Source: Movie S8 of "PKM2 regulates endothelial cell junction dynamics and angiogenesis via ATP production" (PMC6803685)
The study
The authors silence PKM2 with siRNA or inhibit it with the drug shikonin, in cultured human endothelial cells and in mouse retina, and examine cell-cell junctions, migration, blood vessel sprouting and ATP levels.

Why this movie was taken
It is one of a set of live recordings of human umbilical vein endothelial cells (HUVECs) carrying VE-cadherin-EGFP by lentivirus, with vehicle or shikonin, before or after adding VEGF. This one shows shikonin-treated cells given 50 ng/ml VEGF (the figure legend says 20 ng/ml). Green is VE-cadherin-EGFP, an adhesion protein of endothelial cell-cell junctions. Single panel, confocal fluorescence, 37 °C. One frame per minute, 15 frames; the printed clock is hh:mm, from 00:00 to 00:14, although it is labelled "min". Whether 00:00 is the exact moment of VEGF addition is not stated. Scale bar 10 µm.

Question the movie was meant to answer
How do the VE-cadherin-labelled junctions between cells behave over about 15 minutes in VEGF when PKM2 is inhibited, compared with vehicle-treated cells and with cells not given VEGF?

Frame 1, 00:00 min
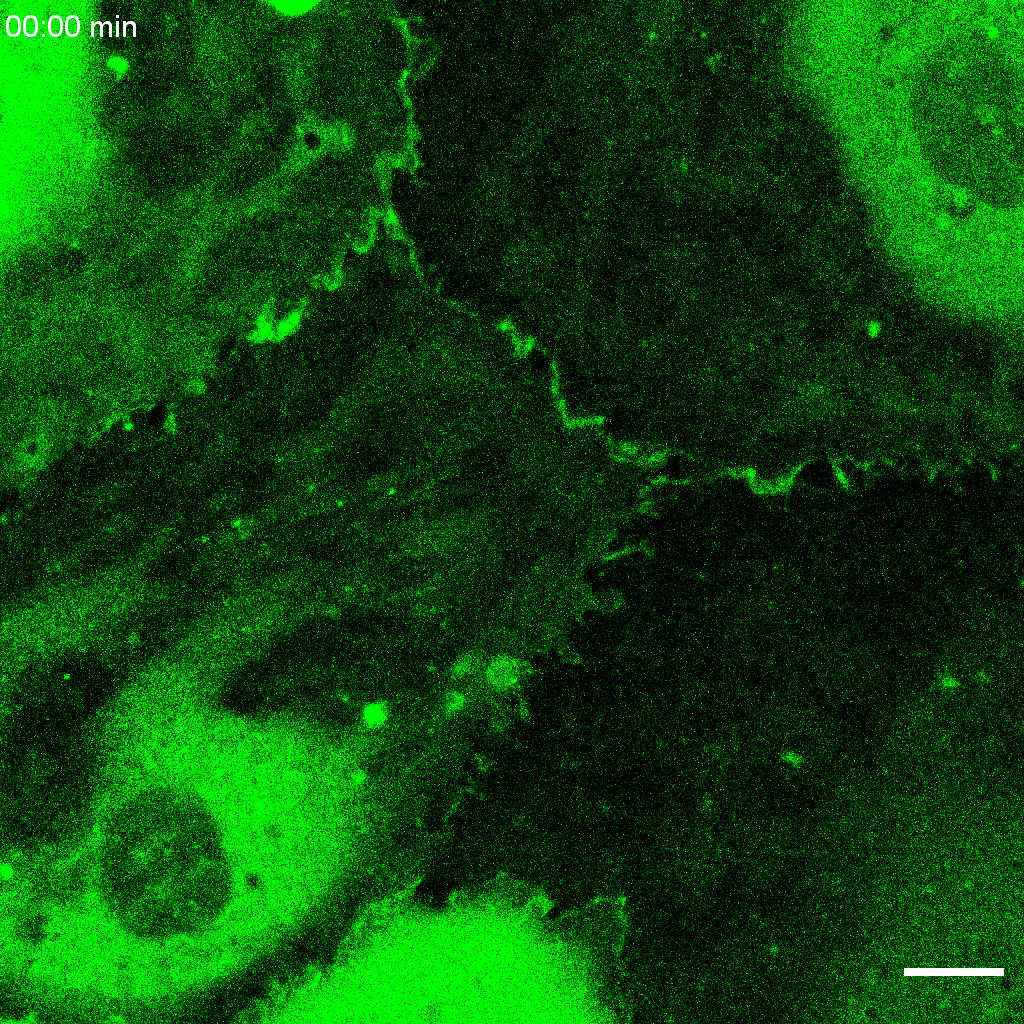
These are HUVECs in a monolayer, each held to its neighbours by VE-cadherin, whose extracellular domains bind across the cell border while catenins link its tail to actin. Junctions are normally remodelled continuously: actin pushes and pulls the membrane while VE-cadherin is internalised, recycled and replaced. In other endothelial work, VEGF acting through VEGFR2 and Src fragments these junctions [PMC4814575]. Such remodelling costs ATP, and PKM2 makes ATP in the last step of glycolysis, so shikonin tests whether junctions can still respond to VEGF when that supply is probably reduced.

At the start, the central cell is still joined to its neighbours, but unevenly. Its border with the upper-right cell is a thin, zigzag and nearly continuous VE-cadherin line, whereas the border with the lower-right cell is broken into short fingers, faint patches and rounded structures. A round dark space about 2 µm wide already interrupts the border between the two right-hand cells. Serrated edges suggest actin pulling on, or protruding at, the contacts. Strong signal around the nuclei is probably newly made reporter in the secretory pathway; bright puncta could be endosomes or lysosomes.

Some of this irregularity may predate VEGF: the companion recording of these same cells in shikonin alone begins with smoother lines and ends with notches and small holes.

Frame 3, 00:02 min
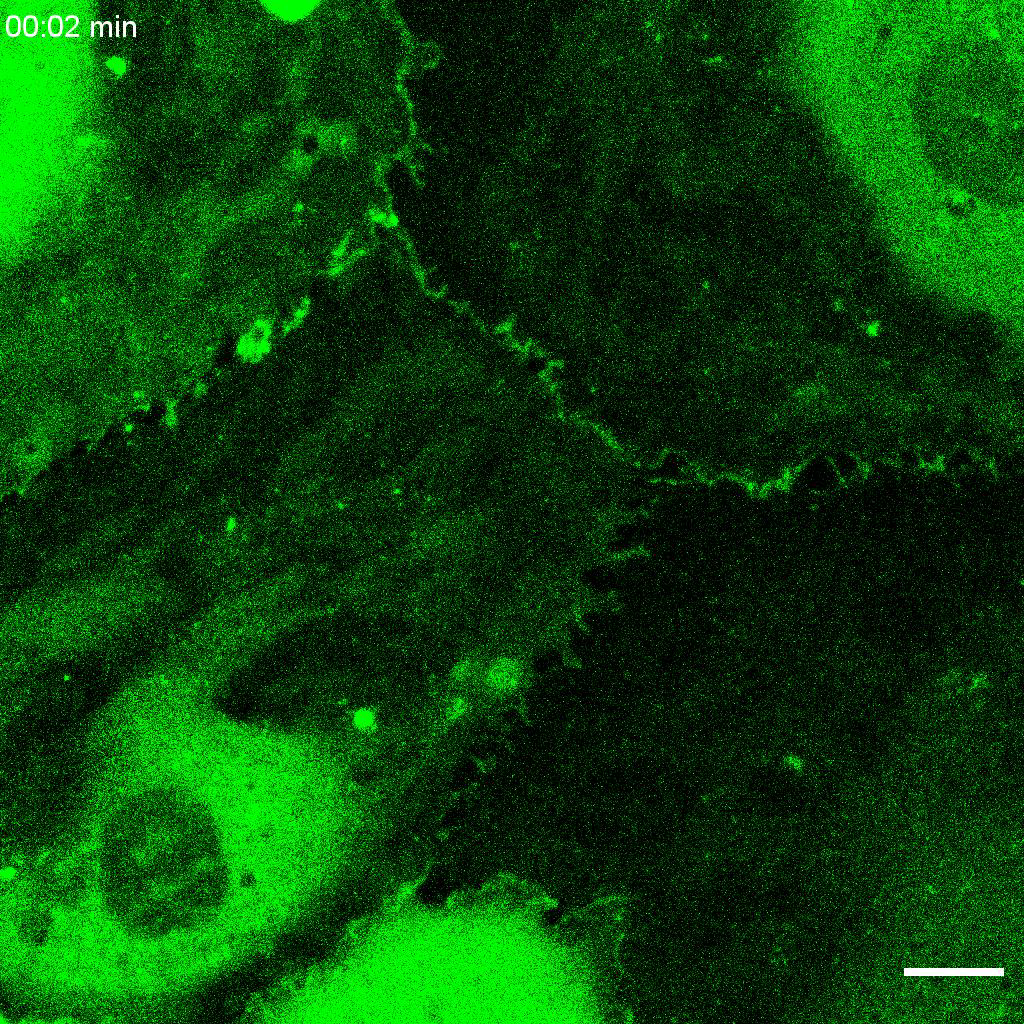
The junctions are still being remodelled within a minute or two, so shikonin has not frozen them, although the cells keep the same neighbours. On the border with the upper-right cell, the sharp step in the VE-cadherin line begins to flatten by 1 min and is a slanting, finely toothed line by 2 min. This shift of a few micrometres is too fast to need new protein synthesis; actin is probably pulling the membrane and carrying VE-cadherin clusters along.

Along the lower-right border, the central cell's rounded lobe keeps its outline at 1 min, then fades by 2 min to faint prongs, while narrow spikes with dark notches line the edge around it. This fits the membrane edge drawing back while adhesive points hold. The darkest notches are dimmer than the body of the neighbouring cell, which favours small openings, though this neighbour carries little reporter, least of all at its thin margin, so some may be membrane.

The clump on the upper-left border rounds up and begins to open at its centre, forming a body about 3 µm across, as a folding membrane overlap or VE-cadherin around a small hole might. A narrow dark space, about 1 µm², appears beside it by 1 min.

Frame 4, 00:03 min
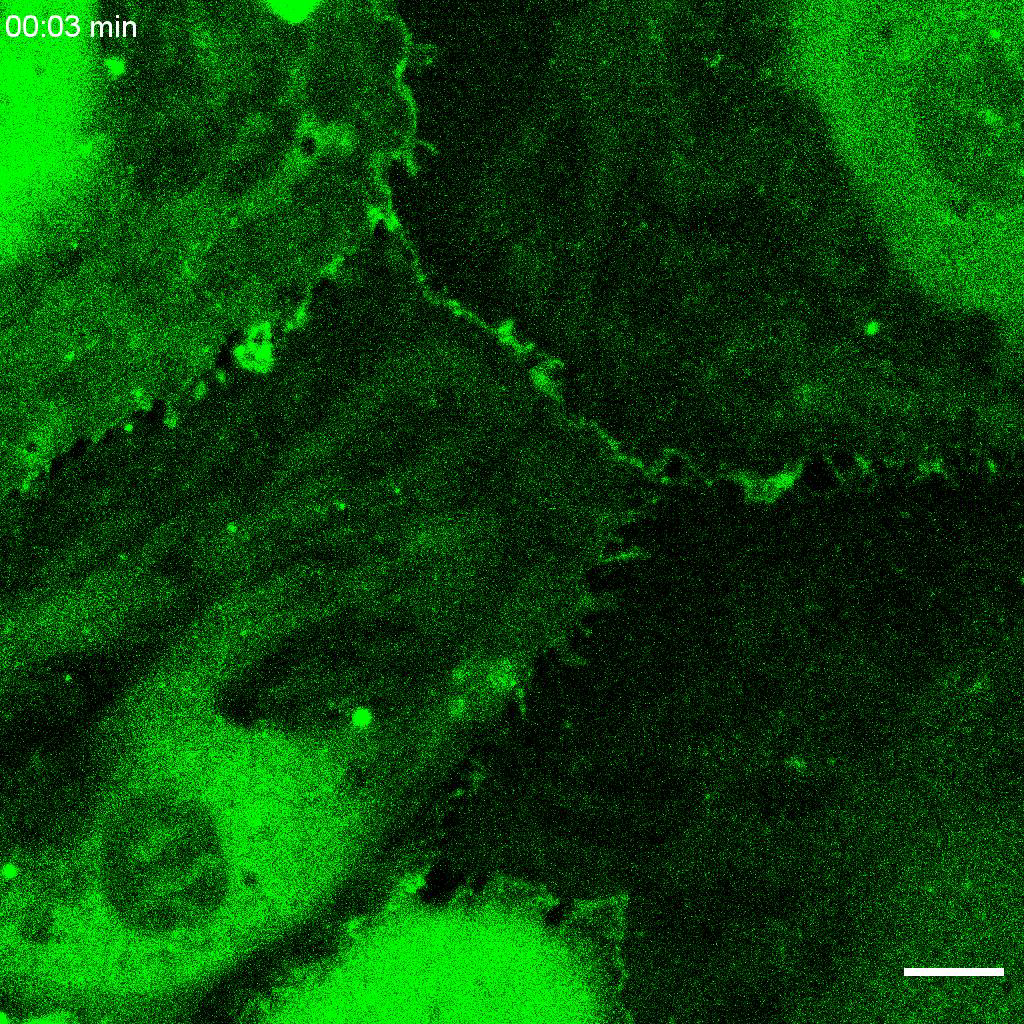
The cells now gather VE-cadherin into broader patches at a few points along their contacts, while keeping the same neighbours. On the central cell's border with the upper-right cell, part of the toothed line thickens into a small plaque. A larger one fills in where the upper-right and lower-right cells meet, next to a dark hole that persists. In other endothelial work, such plaques form when actin pushes a small lamellipodium under or over the neighbour and VE-cadherin binds across the overlap [PMC5738342]. That is probably happening here, although membrane tilting into the focal plane could look similar.

Elsewhere a contact opens. Where the central, lower-right and bottom cells meet, a dark space widens to about 3 µm across, so plaque formation and loss of contact proceed in the same minute. The rest of the lower-right border keeps its spikes and notches with only small changes in shape. The ring on the upper-left border persists as an irregular clump with dark spaces inside, which makes a passing fold less likely. The perinuclear reporter shows no clear redistribution. Junctions are therefore still active in shikonin, but unevenly, and one minute cannot give a rate.

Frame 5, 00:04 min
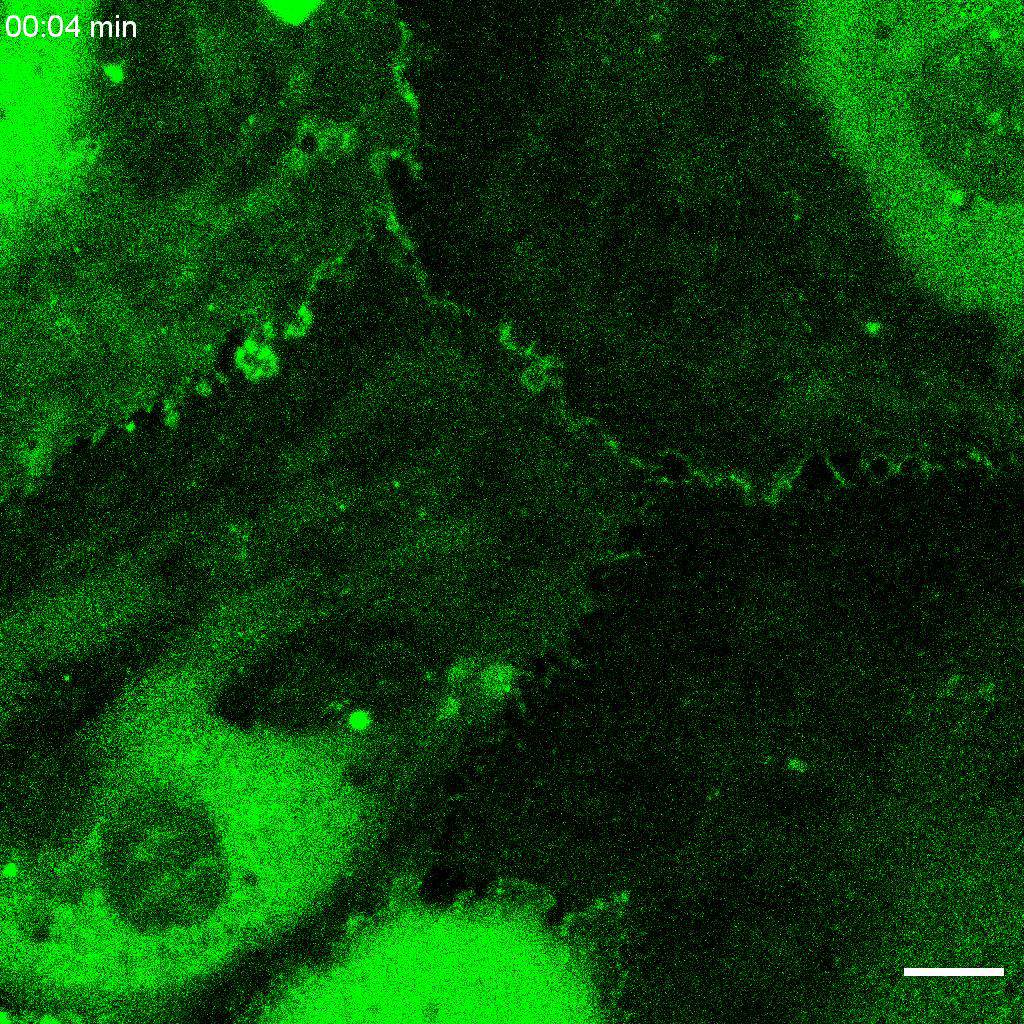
The plaques that formed a minute ago are already coming apart, so these broad contacts are short-lived. Where the upper-right and lower-right cells meet, the filled patch is now a thin zigzag beside the persistent dark hole. On the central cell's border with the upper-right cell, the plaque has opened into a small ring, and the line just above it has thinned to a faint break. If the plaques were membrane overlaps, the lamellipodium has probably pulled back, letting VE-cadherin disperse or gather at the rim. Internalisation could also contribute, but no vesicles are seen leaving.

Near the upper corner of the central cell, a dark slit now lies beside the junction where a bright node has faded. It may be a small gap or membrane with little reporter.

The lower-right spikes fade too, and because junctions dim on several borders at once, a small focus change may exaggerate the loss. The ring on the upper-left border persists, so some VE-cadherin assemblies outlast others.

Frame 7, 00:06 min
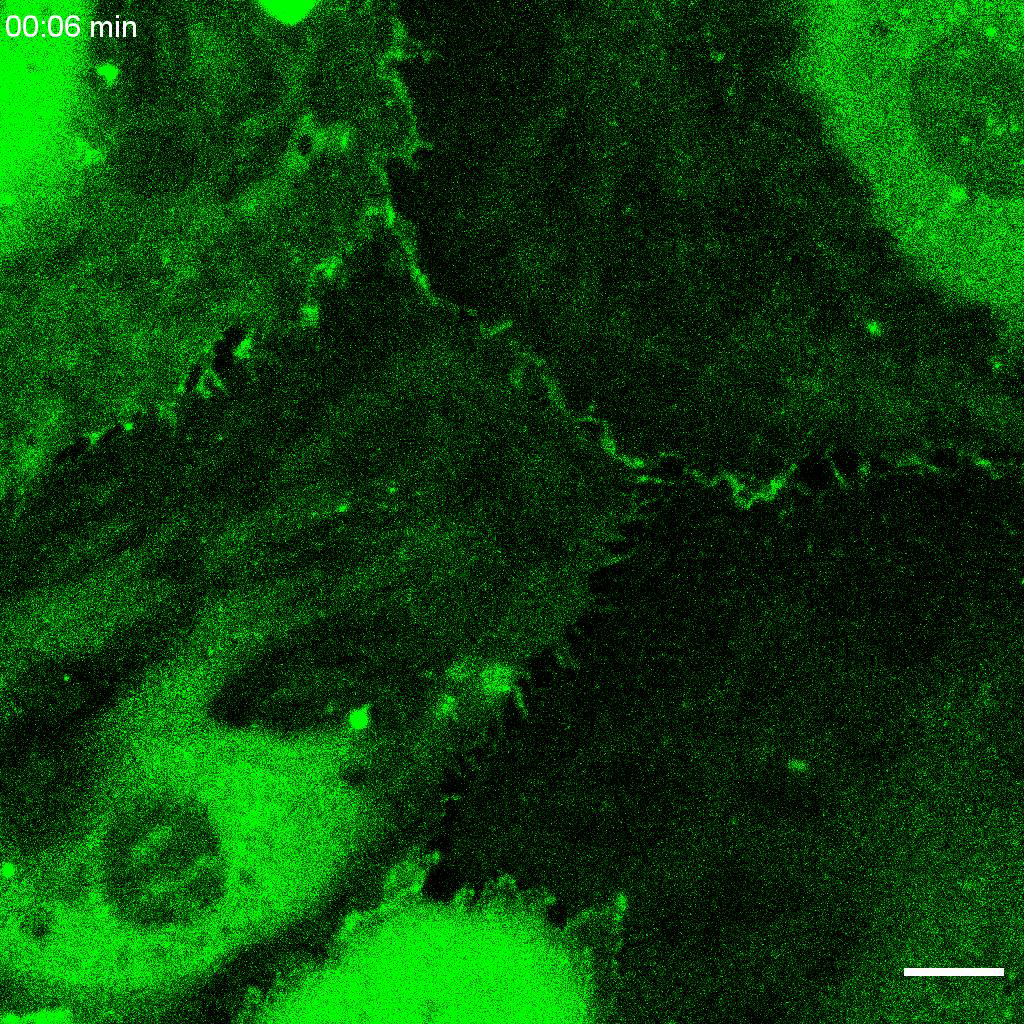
The longest-lived VE-cadherin assembly now comes apart as the contact beside it opens. The ring on the upper-left border, which had persisted since about 2 min, breaks into diffuse patches by 5 min and into short, forked strands by 6 min. The dark space next to it widens at the same time from about 1 to 3–4 µm² and elongates along the border. The overlap or fold was probably pulled open, leaving VE-cadherin along membrane bridges that still tether the two cells. Some could have been internalised, but no vesicles are seen leaving. Farther along this border, away from the corner, a smaller dark space shrinks away, and VE-cadherin patches occupy its place.

The smaller ring on the upper-right border widens at 5 min, then opens into thin arcs. Meanwhile VE-cadherin thickens again where the upper-right and lower-right cells meet, and at the upper corner a continuous strand now runs along the former slit. Loss and reassembly therefore proceed side by side.

The bottom cell's broad, smooth-edged flap facing the lower-right cell becomes uneven and toothed, as expected if membrane withdraws between adhesive points. Spikes sharpen again along the lower-right border, supporting a partial focus effect in the 4 min dimming. The cells keep their neighbours, with remodelling still local.

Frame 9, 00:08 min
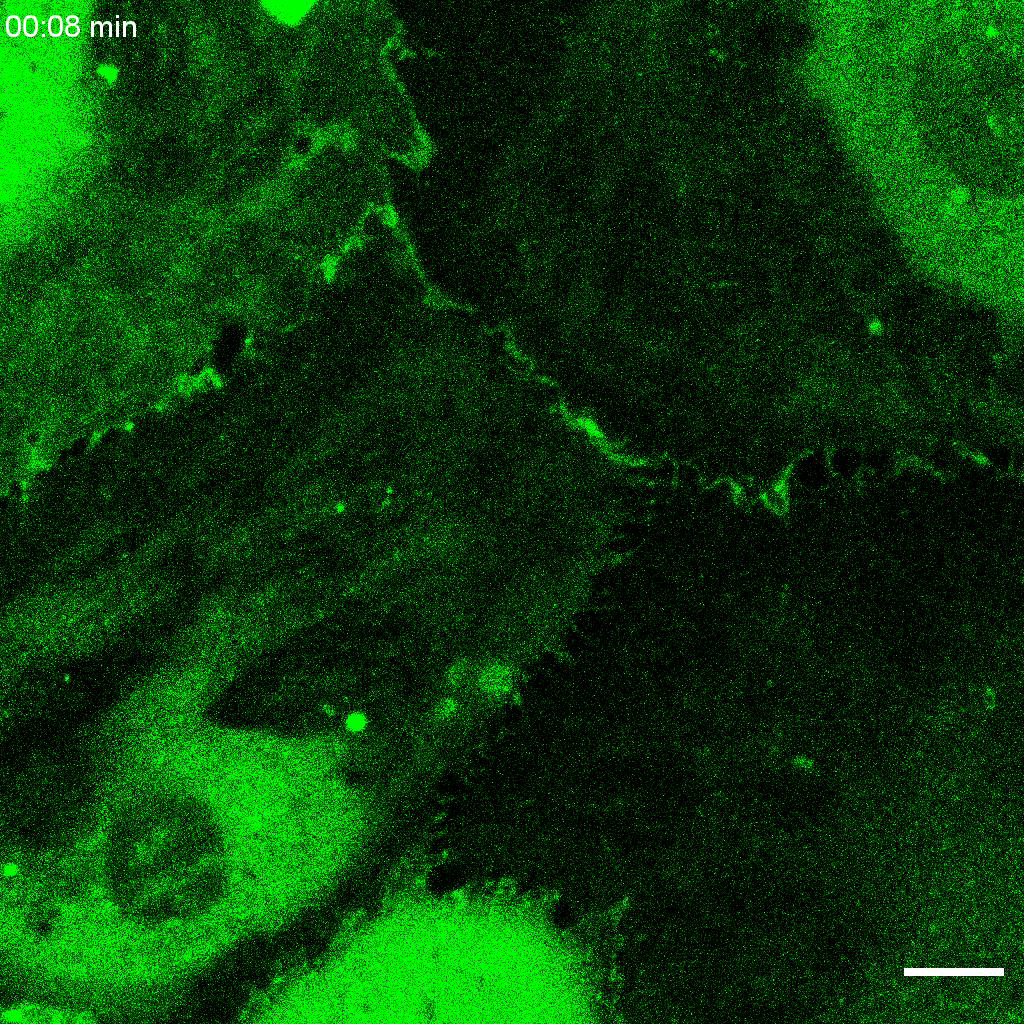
The cells are now consolidating some contacts while losing others, so the response in shikonin differs from border to border. On the central cell's border with the upper-right cell, the open arcs give way to a stepped line by 7 min, then a straighter one with a thick plaque by 8 min, although a short break remains nearer the corner. VE-cadherin probably re-engages here as actin brings the membranes together. Between the two upper cells, the junction sharpens and a small spike widens into a pointed lobe, perhaps a short protrusion into the upper-right neighbour.

On the upper-left border, the dark space keeps widening, to nearly 6 µm² and about 4 µm long by 8 min, and the stretch just beyond thins to a faint trace. The forked strands bunch into a compact cluster at its end, so the ring's breakdown did not clear VE-cadherin there. Adhesion is probably concentrating at the rim as the membrane draws back.

Where the two right-hand cells meet, the plaque becomes a small triangular loop beside the lasting hole. The lower-right spikes and the flaps of the bottom cell fade; a focus change may contribute, because cytoplasm dims too at 8 min.

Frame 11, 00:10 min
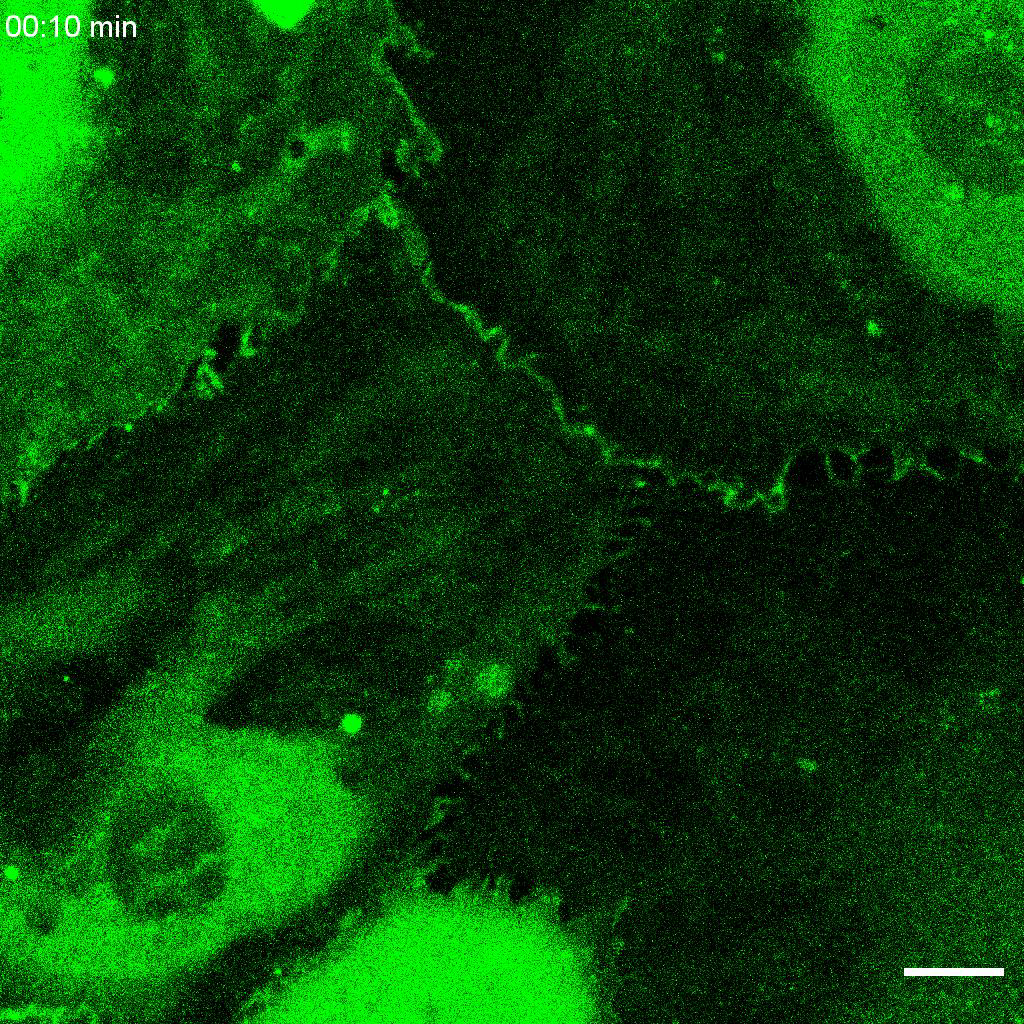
The cells are now opening spaces along several contacts and closing one elsewhere, while the central cell keeps a continuous seam with the upper-right cell, so the outcome still differs from border to border. Near the upper corner, the VE-cadherin strand bridging the former slit at 8 min parts by 9 min, and a dark hole lies there by 10 min. The neighbouring lobe first sharpens to a point, then breaks into hooked pieces, as expected if a brief protrusion is retracting.

Where the right-hand cells meet, dark spaces become a clearer row, divided by thin VE-cadherin strands, and the largest grows from about 5 to 8 µm². Actomyosin is probably drawing membrane back between adhesions that still hold. The largest space is far dimmer than either cell, so a real opening is likely, although membrane lying outside the optical section is not excluded. Notches along the lower-right border also deepen, yet the space where the central, lower-right and bottom cells meet shrinks until little remains.

On the central to upper-right border, the plaque thins as the line becomes more continuous, so VE-cadherin may be spreading along it. The upper-left cluster reopens into a small loop, while the bright strand nearer the corner fades.

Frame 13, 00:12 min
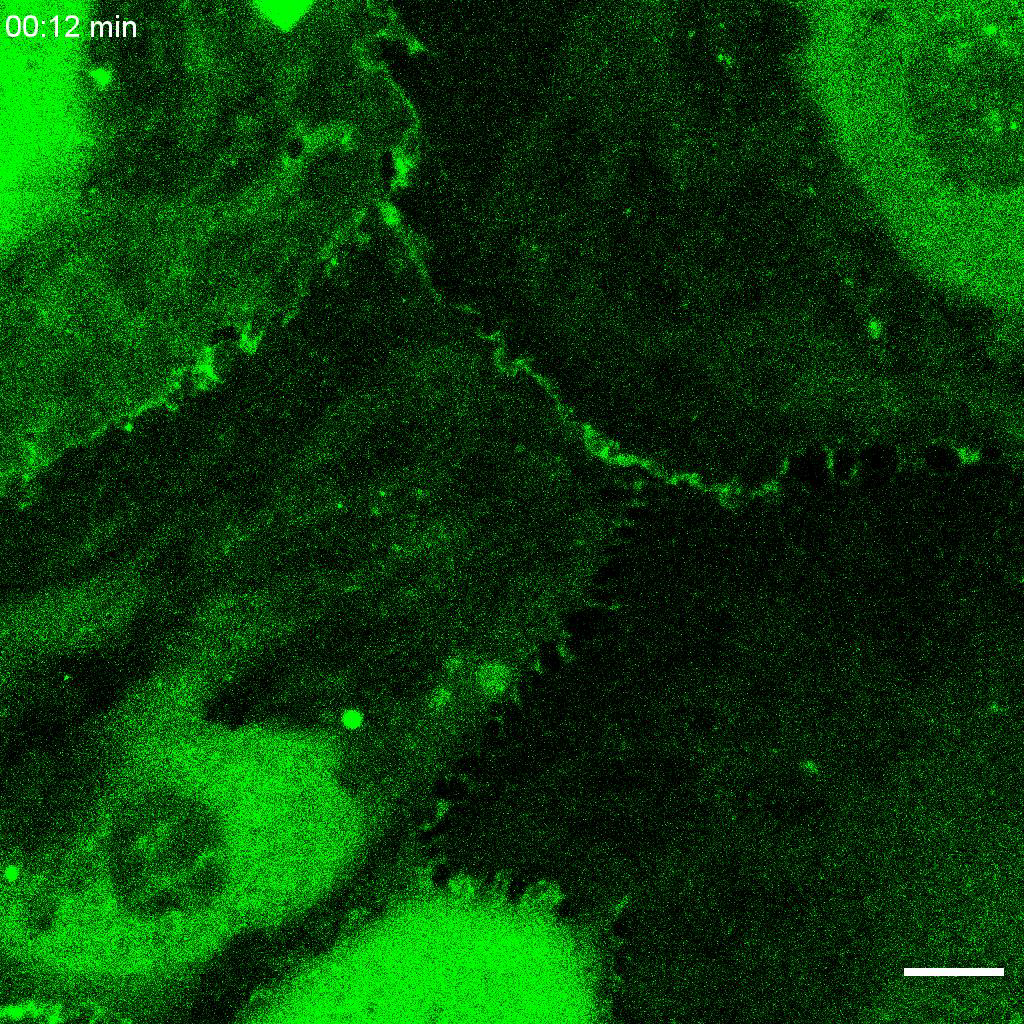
The cells are now closing some of the spaces beside their contacts, so openings of this kind can be reversed in shikonin. On the upper-left border, the dark spot that had lasted for most of the movie is still wide at 11 min but shrinks to a small remnant by 12 min. The forked VE-cadherin strands beside it merge into compact patches, and the line beyond them becomes more continuous. Actin-driven protrusion has probably pushed membrane across the space and let VE-cadherin re-engage, though sliding of overlying membrane would look similar.

Near the upper corner, the hole narrows to a slit beside a new bright patch, while the hooked pieces resolve into a smooth arc, supporting retraction of the lobe.

The seam with the upper-right cell changes unevenly: a plaque thickens again lower down, while its upper stretch thins to a faint break, so the even spread suggested at 10 min did not last. Between the right-hand cells, the holes persist and some dividing strands fade. Closure is therefore local.

